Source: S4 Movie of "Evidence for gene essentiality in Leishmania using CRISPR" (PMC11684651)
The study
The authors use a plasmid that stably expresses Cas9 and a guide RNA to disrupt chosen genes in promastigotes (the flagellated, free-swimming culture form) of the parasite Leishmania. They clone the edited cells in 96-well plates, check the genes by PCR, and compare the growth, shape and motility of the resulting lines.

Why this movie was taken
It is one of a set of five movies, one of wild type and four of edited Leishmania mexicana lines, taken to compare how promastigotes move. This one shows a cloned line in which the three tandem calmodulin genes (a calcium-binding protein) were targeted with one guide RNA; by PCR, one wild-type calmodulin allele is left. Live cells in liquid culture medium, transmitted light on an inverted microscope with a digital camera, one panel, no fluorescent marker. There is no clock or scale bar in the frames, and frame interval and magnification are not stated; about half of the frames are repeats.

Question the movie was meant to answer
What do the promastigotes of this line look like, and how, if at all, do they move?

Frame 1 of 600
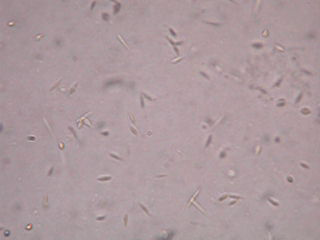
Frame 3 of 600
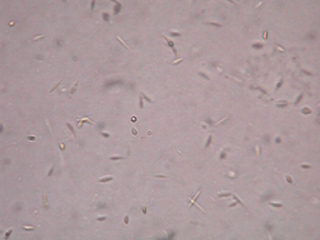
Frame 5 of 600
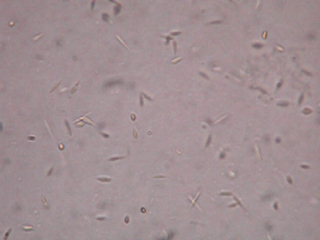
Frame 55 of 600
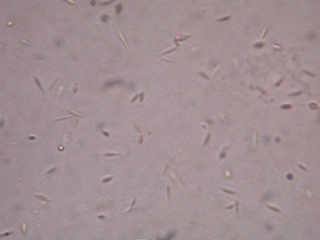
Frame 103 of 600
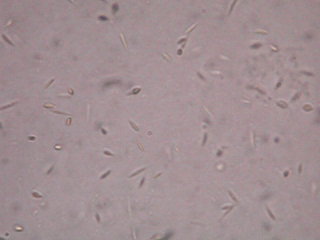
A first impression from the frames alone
A lasting hinged pair forms from two cells that were separate at the start, so a durable link need not be a division remnant. Note 15 left incomplete division open for this pair. In the sampled frames the two dark cells begin apart by roughly one to two body lengths (1-206), touch at 221-240, and are clearly apart again at 287-376. They come together at about 411-428, lie end-on as a dumbbell at 445, and remain in contact while hinging from about 411 to 599. If these are the same two cells throughout, the long final contact followed an encounter, so adhesion can produce the hinged, lasting pairs that elsewhere resemble posterior-bridge doublets. The dumbbell at 445 also shows that two touching cells can look end-on like the supposedly dividing doublet higher up. In addition, the cells stay within about two body lengths even when apart, and a faint thread extends from one of them at about 325-393, toward the other at 341. This could be a flagellum, or possibly a thin tether that draws them back together. The tether is speculation.

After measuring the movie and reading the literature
Two slow parasites meet and linger, bond unproven
Two barely moving Leishmania cells that start apart come together late in one movie and stay beside or over each other to the end, but they shift around each other and come visibly apart several times, and the movie cannot tell a weak bond from slow neighbours lingering by chance.

What could not be tested comes first. The movie has no depth or label, covers one pair, and my attempts to calibrate on a pair that seems truly joined, in the PKAC1-null movie, failed twice. Whether these cells stick is therefore undecided.

Most cells of this calmodulin-depleted line hardly travel; they wobble, tip on end and drift. In one pair at lower right the encounter is real. Fitted in every frame, the centres are a median 17.6 px apart at first, about 10 px at 220-268, up to 27 px at 333, under about 9 px from 401, and 0.4-10.8 px from 424 to 600; a body is roughly 10-12 px. The field is stable. Crops keep the bodies distinct while elongated cells visit and leave, though automatic tracking failed at about 285-320 and labels swap while the bodies overlap.

The lasting hinge is not confirmed. The cells resolve apart again in 21 of 177 frames, or 18-32 depending on threshold. B lies first by A's flagellar end, later by its opposite end, later along its flank. Much of 424-530 is overlap in projection. The momentary dumbbell at 445 does show that two touching or overlapping cells can mimic a dividing doublet.

Does lingering need a bond? Replaying the pair's earlier motion without attraction keeps them this close in about a quarter of runs and gives the full pattern in 9-13%, with stricter versions at 8% and 1.4%; the pair was chosen because it met. Long-lag motion is lower after meeting, but unbonded runs selected for staying close look the same. Two things favour adhesion: a sudden closing at 422-424, and both cells apparently going end-on together at about 430-445, which never happened in 362 frames apart. I put chance lingering at about 52% and weak adhesion at about 38%.

The thread is most simply A's flagellum: it points away from the straight line to B and nothing dark lies midway, though the flagellum itself is detected. A fainter or curved thread would be missed.

The paper does not describe live pairing, but S1 Fig page 5 pictures clumps and touching cells in surviving clones of this genotype, and Fig 6B shows flagella reaching neighbours. Slow cells also gather in the PKAC1-null movie, by eye, so nothing here points to calmodulin.

Verdict: one real late encounter; the bond and its cause are untested, the visible tether unsupported, and the event ordinary.

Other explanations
(1) Weak, sliding or flagellar adhesion after an encounter, about 38%. For: distance falls from about 8 to 3 px within about two frames at 422-424; joint upending at about 430-445 with a baseline of 0 of 362; S1 Fig page 5 shows clumps and touching cells in other fields of surviving (+--/---) clones, and in Fig 6B flagella run up to neighbouring bodies, in a dried smear. Against: reopened gaps, moving contact place, bonded-versus-free motion not separable. (2) Overlap at different depths with no contact: part of the leading reading, not excluded for 424-530; less apt at 536-545 where the ends meet in similar focus. (3) Pre-existing thread or division remnant, about 5%: no dark line midway, thread belongs to A, 27 px apart without a ceiling. (4) Identity swap with a passing cell, about 5%: separate bodies in dense crops.

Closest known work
PMC11684651 (opened; source) is nearest: S1 Fig page 5 pictures clumps among surviving calmodulin-depleted cells, and the text reports slow swimming. What differs is only that the movie shows two separate cells coming together; whether they stick is not shown. PMC6615630 (opened at search words only): motility screen of L. mexicana flagellar mutants; no passage on pairs or rosettes returned. PMC8827483 and PMC8794473 (opened at search words only): culture crosses, which imply cell contact; no live pairing in the passages returned. PMC4159584 (abstract only): T. brucei daughters joined by a bridge before abscission, the division-remnant alternative. PMC6333917 (abstract only): boundary behaviour of single swimmers. Established knowledge, not tested here: culture promastigotes clump and form rosettes.

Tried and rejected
Stage drift: at most 0.25 px. Repeated frames could not be separated because every frame is re-encoded; bootstrap blocks of 10-30 frames were used. Straight tether: not found, with A's flagellum as positive control. Fixed hinge: not seen. My first reading that relative motion is not reduced after meeting is withdrawn: it spanned the label swap, and within-window values are lower at long lags, though selection alone gives this too. Positive-control tracking of the S3 V pair failed twice: frozen coordinates, then drift off the pair; neither result is used. Coarse tracking in all five movies gave median 50-frame displacement of 2.67 (this movie), 5.22 (S1), 0.75 (S2), 2.05 (S3), 6.11 (S5) px, including fixed specks, and cannot measure pair lifetimes. Five literature searches for rosettes, clumping, doublets, motility mutants and mating pairs, plus one repeat, gave no live-imaging match.

